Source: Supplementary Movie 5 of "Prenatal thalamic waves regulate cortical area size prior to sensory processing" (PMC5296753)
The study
The authors image spontaneous calcium activity in acute brain slices from mouse embryos and test whether thalamic nuclei serving different senses influence one another before birth.

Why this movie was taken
It shows a slice from an E16.5 MGv-Kir embryo, in which tamoxifen at E14.5 induced the potassium channel Kir2.1 (fused to mCherry) in a mosaic of neurons of the auditory thalamic nucleus (MGv), to silence activity there. MGv is not labelled in this view. The slice is loaded with the calcium dye Cal520; fluorescence change is shown in pseudocolour (no colour scale given; the background is dark blue). Single panel, widefield camera. Dashed lines and labels mark the visual nucleus (dLGN) and the somatosensory nucleus (VPM). The caption states 2 min of real time, accelerated, at 250 ms per frame; 315 frames at that interval would be only about 79 s, so exact timing is unsure. No clock or scale bar.

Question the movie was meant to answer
When the auditory nucleus is manipulated, where and when does calcium change in the dLGN and VPM, and how far does each event extend?

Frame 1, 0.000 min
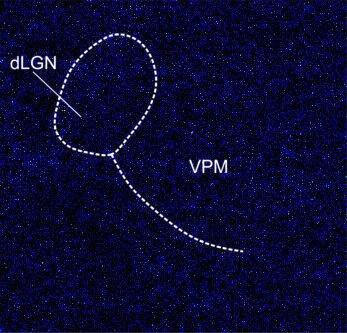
The slice is between calcium events: neither dLGN nor VPM neurons show a coherent rise in Cal520 fluorescence, only scattered speckle with the same texture inside and outside the outlines, most likely camera noise. Because the display shows fluorescence change, darkness means steady calcium, not absent cells.

These nuclei hold young thalamocortical neurons, whose axons are growing to visual (dLGN) and somatosensory (VPM) cortex. At E16.5 the eyes and whiskers cannot yet supply patterned input, and a slice has lost those inputs anyway, so any activity must arise within the tissue. In embryonic thalamus, neurons are known to depolarise spontaneously, opening voltage-gated calcium channels, and to recruit neighbours through gap junctions and probably early synapses, producing waves that can cross between nuclei. The dashed borders are therefore anatomical limits, not necessarily barriers to activity.

The experiment perturbs a third member of this network. Kir2.1 leaks potassium outward, holding the expressing MGv neurons near the potassium equilibrium potential and away from threshold. Since expression is mosaic, some MGv neurons may remain excitable. The test is whether dLGN and VPM, not the intended targets, still fire, and whether their events stay local or spread. One quiet frame cannot answer that; silence between events is expected.

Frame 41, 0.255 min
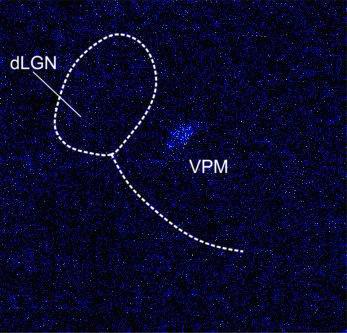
A small group of VPM neurons has become active together, the first coherent calcium event in the movie. Cal520 fluorescence rises in a compact, oblique patch inside VPM, a short distance from its border with dLGN. The tissue was silent until then: the patch is absent about 3 s earlier by the nominal timing, so calcium rose within that window. The patch spans roughly a third of the dLGN's width, too large for one cell body, so probably many neighbouring neurons fired together, through gap junctions or shared early synaptic drive. Widefield blur may enlarge its apparent extent.

VPM, then, can still generate activity in this slice with Kir2.1 in MGv. dLGN neurons show no matching rise, so the event has not crossed the border. It could be a local burst or the start of a wave; only whether the patch expands or fades in place will tell. One event also cannot show whether MGv silencing changed VPM's behaviour.

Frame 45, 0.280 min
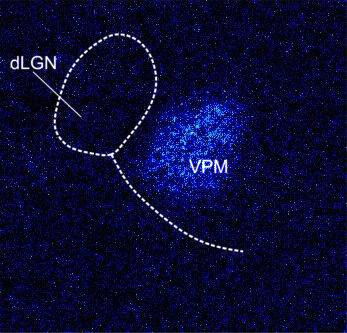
The VPM event is a spreading wave, not a burst that fades in place: active neurons are recruiting their neighbours. In about 1.5 s of nominal time, the active patch grows until it is nearly as wide as the dLGN. It lengthens first along its oblique axis, roughly parallel to the facing dLGN border, then broadens on both sides, perhaps because coupling is stronger along that axis.

This stepwise recruitment argues against one input firing all the cells at once. It fits depolarisation passing between neighbours, probably through gap junctions and sodium spikes, though released glutamate or potassium could contribute. Cal520 signal also strengthens in the core while the edge advances, so the first neurons keep high calcium: they are still firing, or clear calcium more slowly than the wave spreads.

The near edge now approaches the dLGN, whose neurons remain quiet. Whether the wave stops there or crosses is still open.

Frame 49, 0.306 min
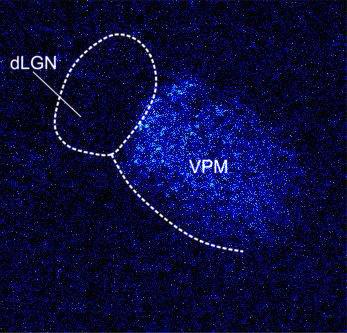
The wave has recruited most of the visible VPM and now reaches the dLGN border. Over about 1.5 s of nominal time, active neurons spread outward on nearly all sides of the starting site: toward the dLGN, along its flank, and far into the opposite end of VPM. Beyond VPM's curved border the tissue stays dark, so recruitment seems to follow the nucleus's outline there, perhaps because cells across it are weakly coupled or less excitable.

The neurons that started the event are now recovering. Cal520 signal in the original core is weaker than a second earlier, while the strongest signal has shifted to cells beside the dLGN. The earlier sustained core was therefore brief; firing there has probably slowed, letting pumps and exchangers lower calcium.

A little signal touches the dLGN's edge, but widefield blur could account for it. Most dLGN neurons remain quiet, so crossing is not established.

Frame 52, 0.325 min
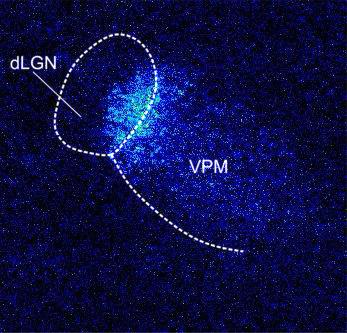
The wave has crossed from VPM into the dLGN, so somatosensory neurons are probably recruiting visual ones. Over about 1.1 s of nominal time, dLGN neurons along the shared border activate first, then those deeper in, until nearly half the nucleus's width is involved; its far side is still quiet. Blur from VPM cannot explain this, because Cal520 signal in the dLGN strengthens as most of VPM fades and is now the strongest seen. The faint edge signal in the last note was therefore probably the start of the crossing.

The continuous front favours cell-to-cell spread over a separate dLGN event, through gap junctions or another local signal. VPM's outer curved border still holds, so coupling or excitability probably differs between borders. The stronger dLGN signal could mean more synchronous firing, larger calcium entry or better dye loading.

VPM-to-dLGN spread thus persists with MGv mosaically expressing Kir2.1, but whether this is more than normal needs control slices.

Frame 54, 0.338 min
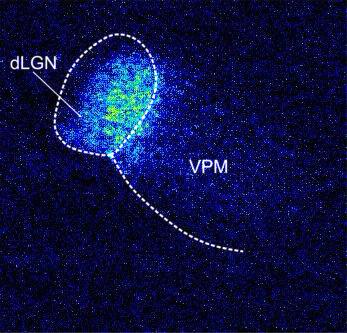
DLGN neurons are now carrying the wave themselves: it grows stronger as it moves away from VPM. In about 0.8 s of nominal time, activity spreads from the half facing VPM across most of the nucleus, reaching the lower outer corner, while the upper tip and upper outer rim stay quiet. The spread is uneven. At first, neurons already recruited brighten and the front creeps along the shared border; then the front sweeps outward quickly.

The strongest Cal520 signal now lies inside the dLGN, away from the border. A signal leaking passively from VPM should weaken with distance, so each group of dLGN neurons probably reaches its own threshold, opens calcium channels and excites the next.

Most VPM neurons are meanwhile returning toward baseline, with residual signal beside the dLGN. The wave does not visibly re-excite them, perhaps because they are refractory. Activity also stops at the dLGN's lower border, so the VPM–dLGN boundary remains the permissive one.

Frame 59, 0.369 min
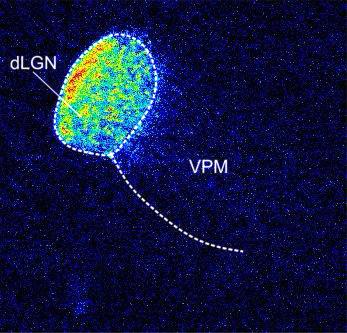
The wave has now recruited essentially the whole dLGN. The outer rim and most of the upper tip, quiet in the last note, activate within about 0.4 s of nominal time. No new area of the nucleus joins after that. Instead, over the next 1.5 s, calcium keeps building in a band along the outer edge, away from VPM, while neurons nearer the VPM border begin to weaken. The fast recruitment suggests that the remaining neurons were close to threshold; the slower rise probably reflects continued firing and calcium entry. The outer band could also have denser cells or better dye loading.

Activity stops sharply at the outer and lower borders, where coupled neurons may simply end. VPM returns almost to baseline without re-excitation, and its faint border halo could be residual calcium or blur.

A small, faint signal also appears well below the dLGN as the nucleus fills, and persists. It might be dLGN axons carrying spikes outward, or a separate cell group; its timing alone cannot decide.

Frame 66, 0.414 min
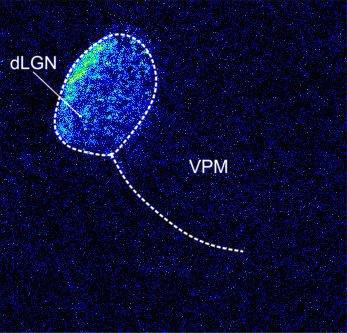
DLGN neurons are recovering: with no new front, firing has probably largely stopped, and pumps and exchangers are clearing calcium. Over about 2.7 s of nominal time, Cal520 signal falls throughout the nucleus, far more slowly than recruitment swept across it. Decay kinetics, including calcium buffering by the dye, probably set this pace.

Neurons along the upper outer edge keep the most calcium, though they too are declining. They were recruited among the last, but only by about 0.4 s, so the delay alone hardly explains their persistence. They probably reached a higher peak or fired longer; denser cells or better dye loading could also contribute.

VPM neurons are not re-excited, so no return wave appears. The border halo fades alongside the dLGN, favouring blur over residual VPM calcium. The faint signal below also disappears, ahead of the dLGN. Its rise and fall during this event suggest a link, but its origin remains uncertain.

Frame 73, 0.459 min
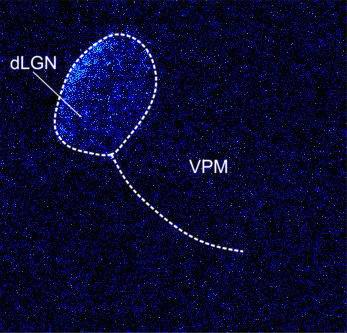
DLGN neurons continue to recover without firing a second burst. Cal520 signal falls steadily through the nucleus over another 2.7 s of nominal time, leaving a weak signal just above background. The upper outer edge stays highest but declines along with the rest, and no patch rebounds. This smooth decline fits calcium clearance after firing has stopped, rather than a group of neurons at that edge sustaining activity, though sparse firing would be hard to detect.

The dLGN recovers more slowly than VPM did: VPM was nearly at baseline about 4 s after its wave filled it, whereas dLGN signal is still visible more than 5 s after its peak. Its stronger response would simply take longer to fade, but longer firing or slower clearance could also contribute.

VPM stays quiet and the border halo is essentially gone, as expected if it was dLGN blur. VPM's silence cannot distinguish refractory neurons from a lack of drive.

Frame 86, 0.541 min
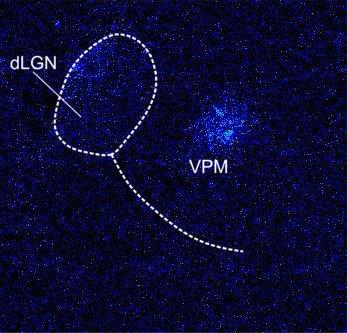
VPM neurons have started a second event, so whatever kept them quiet after the first wave is over about 16 s of nominal time later. A focus small enough to be one or a few cells appears well inside VPM. Within about 0.8 s, activity spreads to a patch roughly half the dLGN's width. The starting cells remain among the strongest in Cal520 signal while the patch extends farther toward the dLGN and the upper VPM than toward VPM's curved border. This again favours a few initiating neurons recruiting neighbours over simultaneous input. Recovery of sodium channels, or of whatever limits excitability, probably sets the minimum interval.

The dLGN has meanwhile returned nearly to baseline, with a trace at its upper outer edge and no rebound, so its neurons did not visibly trigger this event. A tiny spot outside that edge appears slightly earlier and fades. It is probably an isolated active cell or small cluster, and the silent tissue between argues against a link. Whether this event will cross is still open.

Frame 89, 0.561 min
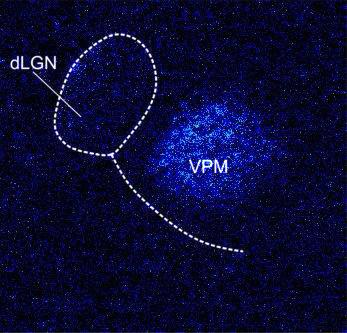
VPM's second event is now a full travelling wave, with active neurons steadily recruiting neighbours. In about 1.2 s of nominal time, the patch grows from roughly half the dLGN's width to wider than the dLGN. Recruitment is lopsided: the front advances most toward the dLGN's lower corner and VPM's curved border, less toward the opposite side, and hardly at all toward upper VPM, where early spread has stalled. Cells there may be less excitable, still partly refractory or outside the nucleus, whose upper limit is not drawn.

The starting cells remain visible in Cal520 signal as the front moves on, so their calcium outlasts the moment of recruitment. This wave began deeper in VPM than the first, suggesting that different neurons can initiate waves rather than one fixed pacemaker.

A quiet strip still separates the front from the dLGN, whose neurons show only fading residual signal. Crossing has not occurred, and whether dLGN neurons have regained excitability is untested so far.

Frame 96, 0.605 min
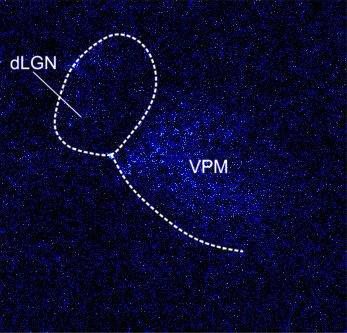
The second VPM wave reaches the dLGN border but does not visibly cross it. Over the first 1.5 s or so of nominal time, active neurons recruit cells up to the dLGN's lower corner and along much of VPM's curved border, beyond which the tissue again stays dark. Cal520 signal then falls across VPM within about 1.1 s, starting with the earlier-recruited core; neurons beside the dLGN, recruited late, now hold the most.

dLGN neurons show only the faint leftover signal at their upper outer edge, so contact between the nuclei does not guarantee transfer. They may still be refractory: they last fired about 15 s ago, similar to the interval after which VPM restarted, but their stronger, longer response could need more recovery. Alternatively, this wave arrives more weakly at the border, giving too little drive to reach threshold. Nothing here shows that Kir2.1 in MGv caused the failure, since the first wave crossed in the same slice.

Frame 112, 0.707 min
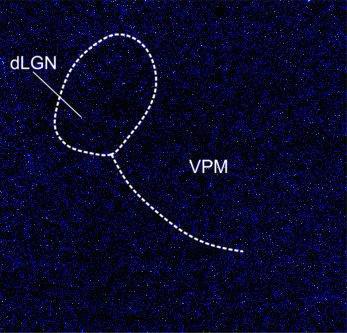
The second wave ends inside VPM: its neurons recover together and dLGN neurons never join. Cal520 signal fades across VPM, leaving only a trace after about 4 s of nominal time and very little by about 5.5 s. Cells beside the dLGN border hold signal a little longer, in keeping with their late recruitment, but no new front leaves them. This fits pumps and exchangers clearing calcium after firing has stopped.

The failure to cross is now firmer. The first wave invaded the dLGN within about a second of reaching its border, so a delayed crossing should have shown by now. VPM activity can therefore be either shared or local in the same slice, with dLGN refractoriness and weak drive at the border still the main candidates.

dLGN neurons still hold a faint remnant of their own wave, strongest at the upper outer edge, about 20 s of nominal time after its peak. That long tail probably reflects slow clearance, though weak continued firing is possible. In the last frame the remnant vanishes at once, together with what was left in VPM. Calcium does not clear that abruptly after so slow a decline, so the recording is probably cut or its baseline reset here, and the end of recovery is not seen.

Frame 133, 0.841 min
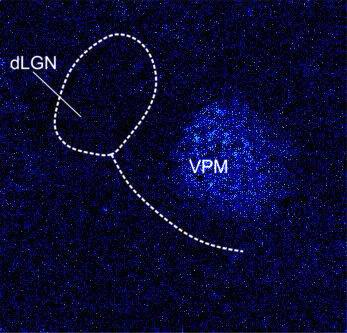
VPM neurons have launched a third wave. Both nuclei stay quiet from the apparent break in the recording until a small, weak focus appears well inside VPM, deeper than either earlier start. The second wave began about 17 s of nominal time earlier, but because recording may be missing in between, only the first interval is secure and no pacing can be inferred yet. The changing start site does show that different VPM neurons can initiate. Within about 1.5 s, neurons around the focus are recruited into a patch roughly as wide as the dLGN.

Recruitment favours the side facing the dLGN, where Cal520 signal is now strongest, while the starting site no longer stands out. As in the dLGN earlier, the response grows away from its origin, which suggests that newly recruited neurons fire actively rather than receive a passive, weakening signal.

A quiet strip still separates the front from the dLGN. Its neurons have now rested at least twice as long since their own wave as when the second wave arrived. Crossing would fit the refractory explanation; another failure would favour weak drive at the border.

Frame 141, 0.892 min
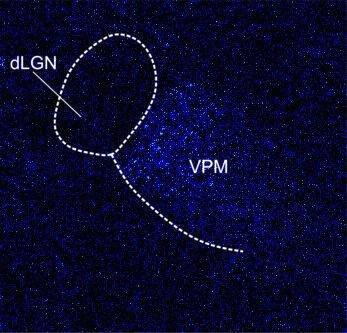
The third wave reaches the dLGN but arrives weakly and has not crossed. Over the first 1.5 s or so of nominal time, VPM neurons recruit neighbours toward the dLGN and, more faintly, along VPM's curved border, while the deeper, earlier-recruited cells begin to recover. Over the next 1.5 s, Cal520 signal drops throughout VPM even as the last activity edges up to the dLGN border, leaving a dim band beside it, less than half as strong as the first wave was there just before it crossed.

dLGN neurons stay quiet despite resting at least twice as long as before the second wave arrived, so simple refractoriness now explains the failures less well, though a slower recovery remains possible. Weak drive at the border fits better. The first wave began close to the dLGN and was strongest beside it before crossing; the second and third began two to three times farther away. Perhaps waves starting farther away lose synchrony, delivering too little simultaneous excitation to bring dLGN neurons to threshold. Three waves cannot prove this, and contact is recent enough that a late crossing is not excluded.

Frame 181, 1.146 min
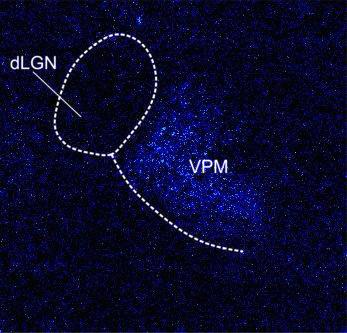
VPM neurons have launched a fourth wave, now approaching the dLGN. The third ended without a late crossing: Cal520 signal in VPM was almost gone about 2.6 s of nominal time after the last note, and both nuclei then stayed quiet for several seconds. The new focus appears deep in upper VPM, another starting site, so no single fixed pacemaker drives these waves. The tissue's background pattern jumps shortly before it, probably another break in the recording, so its interval from the third wave is not a reliable measure of VPM's recovery.

The focus barely grows at first. Over about 4 s of nominal time in all, neurons are recruited toward the dLGN and along VPM's curved border, forming a crescent, while the initiating cells lose most of their signal. This fits a moving front with recovery behind it; the slow start suggests that the first neurons only just recruit their neighbours.

dLGN neurons remain quiet after a rest more than three times as long as before the second wave arrived, but this front is only now nearing the border. A tiny spot beyond the dLGN's upper tip is already lit when the recording resumes and persists; it is probably an independently active cell or small cluster.

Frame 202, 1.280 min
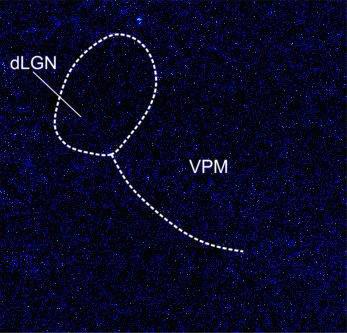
The fourth wave dies out inside VPM, and dLGN neurons again stay quiet. VPM neurons stop recruiting neighbours and recover together: Cal520 signal drops sharply within about 1.5 s of nominal time, is barely above background by about 4 s, and is indistinguishable from noise by the end. The far end of VPM keeps a trace slightly longest. This decline fits calcium clearance after firing has stopped.

Only the first of four VPM waves has therefore invaded the dLGN. When this wave neared the border, dLGN neurons had rested more than three times as long as before the second wave arrived, so lingering refractoriness is now an unlikely explanation unless their recovery is very slow. Weak or poorly synchronised drive at the border fits better, since the three failed waves all began deeper in VPM and were much weaker beside the dLGN. The dLGN also started no wave of its own. Whether Kir2.1 in MGv alters this crossing rate cannot be judged without control slices.

The spot beyond the dLGN's tip outlasts the wave, supporting an independent source, perhaps one cell with sustained calcium.

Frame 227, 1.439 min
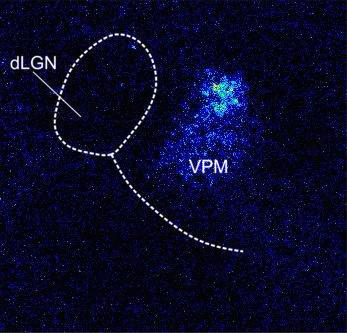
VPM neurons have launched a fifth wave. The tissue's background pattern jumps early in this interval, probably another break in the recording, so the wait since the fourth wave is unknown. A small, weak group near the dLGN border activates first, at almost the site where the first wave began, but fades without spreading. The same place can therefore start a wave or fail to, which suggests that a few active neurons do not always recruit enough neighbours. About 1.5 s of nominal time later, as that group dims, a separate, stronger focus appears in upper VPM. Quiet tissue between them argues against a continuous front, though a subthreshold or out-of-plane link is possible.

Over the next 1.9 s, that focus strengthens while weaker activity extends toward the dLGN and central VPM, reoccupying the first group's site. Cal520 signal remains much stronger at the origin, perhaps because the newly recruited cells are still early in their rise or fire less synchronously.

dLGN neurons show no coherent response, and a quiet strip separates them from the front. A tiny spot just inside the dLGN's upper edge precedes the strong focus and persists, probably one active cell or small cluster. The earlier spot outside the tip vanished exactly at the break, so its switching off was not observed.

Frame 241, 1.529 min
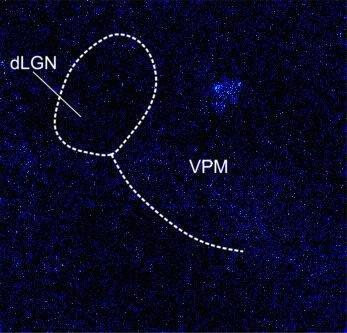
The fifth wave sweeps through VPM and ends there, again without recruiting dLGN neurons. Within about 0.8 s of nominal time, weak activity spreads across central VPM. About 1.1 s later, Cal520 signal is falling there while cells near the dLGN border and toward VPM's far end are the latest to be active, so a front still travels ahead of recovery. By about 4.5 s, most of VPM is near background.

The upper VPM group behaves differently: it keeps its compact outline and fades more slowly, remaining visible at the end. The recruited cells never approached its level, so being early in their rise, as I suggested, does not explain their weakness. The group probably fired longer or more strongly, but better dye loading or a shallower position could contribute; it may even be a distinct cell cluster.

Only one of five waves has crossed. The spot inside the dLGN also fades without recruiting neighbours, so isolated activity there does not start a wave.

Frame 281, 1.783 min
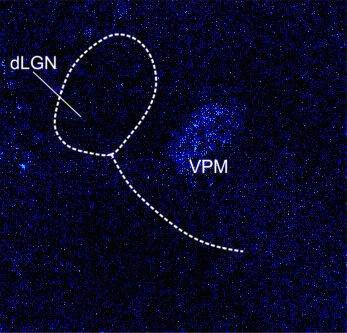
VPM neurons have launched a sixth wave, after the fifth ended without a late crossing. The upper VPM group kept fading slowly without re-exciting its neighbours, as expected of slow calcium clearance, taking about twice as long to halve as VPM cells do in other waves. A faint remnant then vanishes in a single step, probably at another break in the recording, so neither the end of its decline nor the true wait before this wave is known. After the break VPM stays quiet for several seconds; then, within about 1.1 s of nominal time of the first visible focus, active neurons fill an oblique patch nearly as long as the dLGN is wide.

The slow-fading upper group lies mostly outside the new patch. Its neurons could still be less excitable, but earlier waves, before its own burst, also reached no more than about half of it, so it may simply sit at the edge of the tissue these waves recruit. The patch has the first wave's slant but began nearly twice as far from the dLGN. dLGN neurons remain quiet, with a silent strip still between, after the longest rest so far.

A spot beyond the dLGN's outer border is already lit from the break onward and persists, so it is probably independent.

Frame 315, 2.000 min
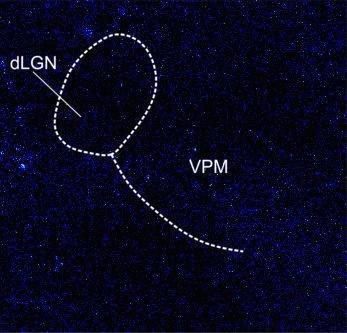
The sixth wave sweeps through VPM and dies there, leaving dLGN neurons silent after their long rest. Within about 2.3 s of nominal time, VPM neurons are recruited toward the dLGN, VPM's curved border and its far end, while the starting site weakens. Cal520 signal then falls sharply within about 2 s, lingering at the far end, and is near background about 2 s later. No late crossing follows.

This wave does not contradict my suggestion that starting near the dLGN helps a wave cross, because it began nearly twice as far from it as the first. The clearest difference is the response beside the dLGN: the first wave was strongest there as it crossed, whereas this one was strongest at the opposite end and only about a fifth as strong at the border. All five failed waves were much weaker there than the first. Weak or poorly synchronised drive therefore remains the best explanation, with distance from the starting site one possible cause.

Across the movie, VPM generates six waves, one invades the dLGN, and the dLGN starts none. VPM thus stays active with Kir2.1 in MGv, but any change in its rate or spread needs control slices. The spot beyond the dLGN's outer border outlasts the wave, supporting its independence.

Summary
Young thalamic neurons generate calcium waves within the slice: a few cells fire, recruit neighbours, then recover as calcium is cleared. Gap junctions mediate such embryonic waves in other work (PMC7619050), though the route is untested here. VPM neurons started six waves, first visible at about 0.25, 0.53, 0.82, 1.08, 1.41 and 1.76 min, from shifting sites. The first filled most of the visible VPM and reached the dLGN border by 0.306 min. It had clearly crossed by 0.325 min, swept most of the dLGN by 0.338 min, and recruited essentially all of it within another 0.4 s. dLGN neurons responded more strongly than VPM neurons and recovered more slowly. The other five waves spread toward the dLGN but died within VPM, the last by 2.000 min; all were much weaker beside the dLGN than the first. dLGN neurons started no wave. Weak or poorly synchronised drive fits these failures better than lingering refractoriness. All times are nominal. Calcium transients decay in about as many frames as in the 250 ms control movies, so that interval is probably right and real durations within a stretch are about a third shorter. The recording also jumps four times (about 0.71, 1.03, 1.29 and 1.62 min), probably cuts or baseline resets.

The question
The movie answers where and how far clearly, and when only within each unbroken stretch; it does not answer the effect of MGv-Kir. VPM events usually occupy much of the visible nucleus. Only the first enters the dLGN, filling it (0.306–0.369 min). The 0.561–0.707, 0.841–0.892, 1.146–1.280, 1.439–1.529 and 1.783–2.000 min frames show waves confined to VPM. Only the first interval is unbroken (about 17 s nominal, 11 s at 250 ms per frame), so the movie gives no event rate. VPM can still recruit the dLGN with Kir2.1 mosaically expressed in MGv, as it does in a control slice (Supplementary Movie 2). Those short control clips each show a chosen wave, so whether rate, size or crossing differs from normal needs longer control recordings and confirmation of MGv silencing. One crossing in one slice gives no reliable crossing rate.

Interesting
1. *Strong drive at the border, not rest alone, may decide crossing.* The first wave began closest to the dLGN and was at least twice as strong beside it, just before crossing, as any failed wave became. In the E17 embBE slice (Supplementary Movie 6), all four large VPM waves crossed. One began far from the dLGN and recruited it about 34 frames after its previous peak, much as the second wave here arrived after 36 and failed. Distance and rest are therefore not decisive there, although age and treatment differ. I am moderately confident. Graded stimulation of VPM, with and without gap-junction or glutamate-receptor blockers, would test the threshold and route.

2. *VPM waves start at different sites.* I am fairly confident that no single fixed site starts them all. A small group at almost the first wave's site fired just before the fifth and failed to spread, so recruitment probably depends on local excitability. Pacing cannot be judged across the breaks. Longer continuous recordings, with stimulation at varied delays after a wave, would measure recovery.

3. *One upper VPM group outlasts the fifth wave* (1.529 min), taking about twice as long to halve as other VPM cells, and lies partly outside every other wave's territory. It may be a distinct cell group with longer firing or slower calcium clearance. Confidence is low, since dye loading or depth could contribute. Two-photon imaging, paired recordings and later identity markers would distinguish these.

